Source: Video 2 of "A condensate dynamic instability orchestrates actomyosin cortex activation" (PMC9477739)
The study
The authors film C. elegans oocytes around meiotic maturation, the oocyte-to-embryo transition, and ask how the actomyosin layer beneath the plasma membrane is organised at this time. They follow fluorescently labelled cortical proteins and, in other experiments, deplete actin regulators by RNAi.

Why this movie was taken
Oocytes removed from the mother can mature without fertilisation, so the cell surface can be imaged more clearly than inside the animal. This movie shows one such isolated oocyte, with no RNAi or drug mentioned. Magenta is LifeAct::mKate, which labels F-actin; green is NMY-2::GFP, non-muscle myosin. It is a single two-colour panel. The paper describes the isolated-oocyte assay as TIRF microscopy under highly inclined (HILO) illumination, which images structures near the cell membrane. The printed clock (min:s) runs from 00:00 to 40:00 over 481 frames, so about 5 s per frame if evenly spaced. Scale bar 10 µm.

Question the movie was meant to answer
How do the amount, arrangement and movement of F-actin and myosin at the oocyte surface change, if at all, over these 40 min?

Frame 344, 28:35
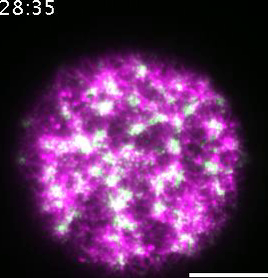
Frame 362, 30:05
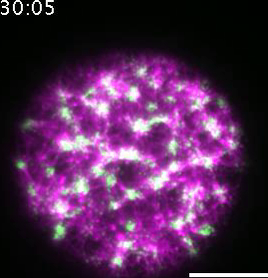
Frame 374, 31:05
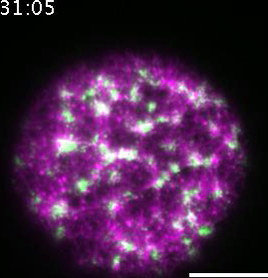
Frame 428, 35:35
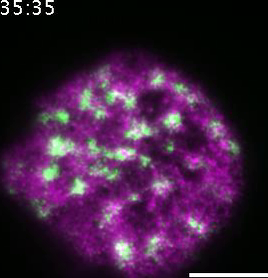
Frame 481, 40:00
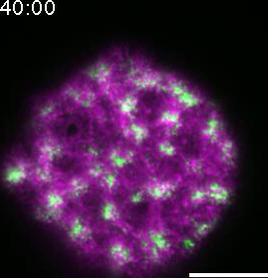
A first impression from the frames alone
A small NMY-2 spot and sparse marginal fibres mark the bulge site minutes before it protrudes. Frames: a small isolated NMY-2 spot sits at the outer margin by 28:30, beyond the dense patch layer. It is found again at nearly the same place at 29:40, 30:05, 30:50, 31:05, 32:00 and 33:05. Thin F-actin fibres run toward this margin around 29:40. The lobe forms around the spot from about 32:00. After the spot fades, a strong NMY-2 patch grows within roughly 1-1.5 micrometres of its position (37:40 to 40:00). The notes treat the fibres, bulge and late patch separately. Inference: the lobe may arise at a predefined weak or specialised cortical site (thin cortex with an anchor, or a meiotic or polar domain) and not at random. Sparse, fibre-only cortex beside contracting cortex is a plausible place for a bleb.

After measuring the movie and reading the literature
A myosin spot near a later egg-cell bulge
In one isolated worm egg cell, a pulsing spot of motor protein sat at the edge for about four minutes before a bulge pushed out there, but 11 of 12 such edge spots did not bulge, so the spot cannot be said to mark the site in advance.

The claim that this spot marks a predefined bulge site fails the tests that could be run. In this one oocyte, 11 of 12 comparable rim spots (frame 357) and 10 of 11 (frame 385) did not lie in a lobe. Repetition in other oocytes, and any link to the spindle, could not be tested.

The spot itself is real. As an isolated C. elegans oocyte builds its first contractile cortex, an NMY-2 spot holds nearly one position at the left margin from about frame 334 to 402. It pulses, peaking at frames 357 and 388 with a trough near 375. A lobe grows there from about frame 378-384, some four minutes after the spot appears. The edge moves out past the spot, which stays put. Meanwhile the margin just above withdraws by about 1.7 um and the footprint shrinks. The lobe touches the image border from frame 395. NMY-2 almost vanishes at frames 402-420, then a strong patch grows 0.6-1.6 um from the old spot.

The match in place is weak evidence. A random arc as wide as the lobe contains a spot about 60% of the time. Counting only the brightest spots, the chance falls to 0.05-0.09, but that cut-off was chosen afterwards and there is one lobe. Two other spots, as bright at frame 357, gave no lobe. A smaller outgrowth near 90 degrees had no listed spot within 20 degrees, although weak tracks were there. LifeAct at the lobe site is low just before onset (5th-21st percentile), but not earlier, and the lowest rim region, mostly near 236 degrees, did not bulge. A late patch as close is common: 7-8 of 11 frame-385 spots, though only 3-5 of 12 frame-357 spots. A strand to the next spot and a gap beside the spot are mainly seen by eye.

The best reading is a bleb-like lobe or spread beside a patchy, contracting cortex, in a cell without eggshell mounted with bead spacers. Bleb, pressure and cause are inferred; there is no membrane label. A myosin pulse tearing nearby cortex remains possible, since the second pulse coincides with onset. In Dictyostelium, myosin clusters and cortex gaps precede blebs (review); what would be new here is one instance in a worm oocyte.

The searched text, supplement and four viewed figures of the source paper do not mention the lobe; ten figures were not opened. Only one of five other movies shows myosin, for 15 s.

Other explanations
(a) A local NMY-2 pulse tears or thins the adjacent cortex and triggers the lobe: about 15%. For: second pulse timed with onset; a dark LifeAct gap beside the spot at frames 382-386 (by eye; 57 against a local median of 89 at frame 384). Against: one event; the first pulse at 357 gave little outgrowth; other bright rim spots gave none; the gap site was similarly dim at frame 344 (58) without a lobe. 
(b) Predefined, specialised site: about 4%. For: spot and late patch within 1.6 um. Against: NMY-2 nearly absent between them; 7-8 of 11 frame-385 rim spots also have a late patch as close (random rim 0.40-0.44), while for frame-357 spots it is 3-5 of 12 (random 0.29-0.34); rim sites at 9, 114, 338 and 313-316 deg also pulse again. 
(c) Meiotic or polar-body domain: about 4%. No chromosome or spindle marker; no ring seen; not pinched off by frame 481. Not excluded. 
(d) Focus, tilt or footprint shift alone: about 7%. For: HILO shows the near-coverslip footprint, and intensity falls after frame 360. Against: outgrowth is local and appears at three thresholds.

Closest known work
Nearest: PMC9037949 (opened, passages read), Dictyostelium blebs. Same: cortex gaps before membrane detachment; myosin accumulates before bleb initiation; a myosin cluster at the front of 78% of blebs, about 72% of those at or beside the bleb. Differs: motile cells, seconds not minutes, 51 blebs with statistics. What is left as new: the same spatial coincidence once, in one C. elegans oocyte, over minutes. 
PMC3989058 (opened, passages read): review; growing bleb first lacks filamentous actin, then cortex reassembles; in zebrafish germ cells bleb site correlates with local myosin increase. 
PMC10569601 (opened, passages read): C. elegans ex utero oocytes with cortical NMY-2 foci and shallow ingressions during polar body extrusion, not a marginal lobe. 
PMC5532237 (not opened): geometry predicts bleb sites. PMC4632591 (not opened): bleb retraction by cortex reforming. One search for C. elegans oocyte blebbing gave no matching report among its hits.

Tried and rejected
Bulge site as the rim minimum of LifeAct: rejected, low just before onset but not lowest, and not low earlier. Spot as a unique rim object: rejected. Early spot continuous with late patch: rejected, NMY-2 nearly absent at frames 402-420. Deep cortical hole: a fixed-window search mostly picked the window edge, so the gap is weak. Lobe size after frame 395: not measurable, cut by the border. Repetition: no other movie has NMY-2 for long enough. The 38 rim tracks of 60 s or more include fragments and duplicates, so the 11-12 spots of a check are used as the count.

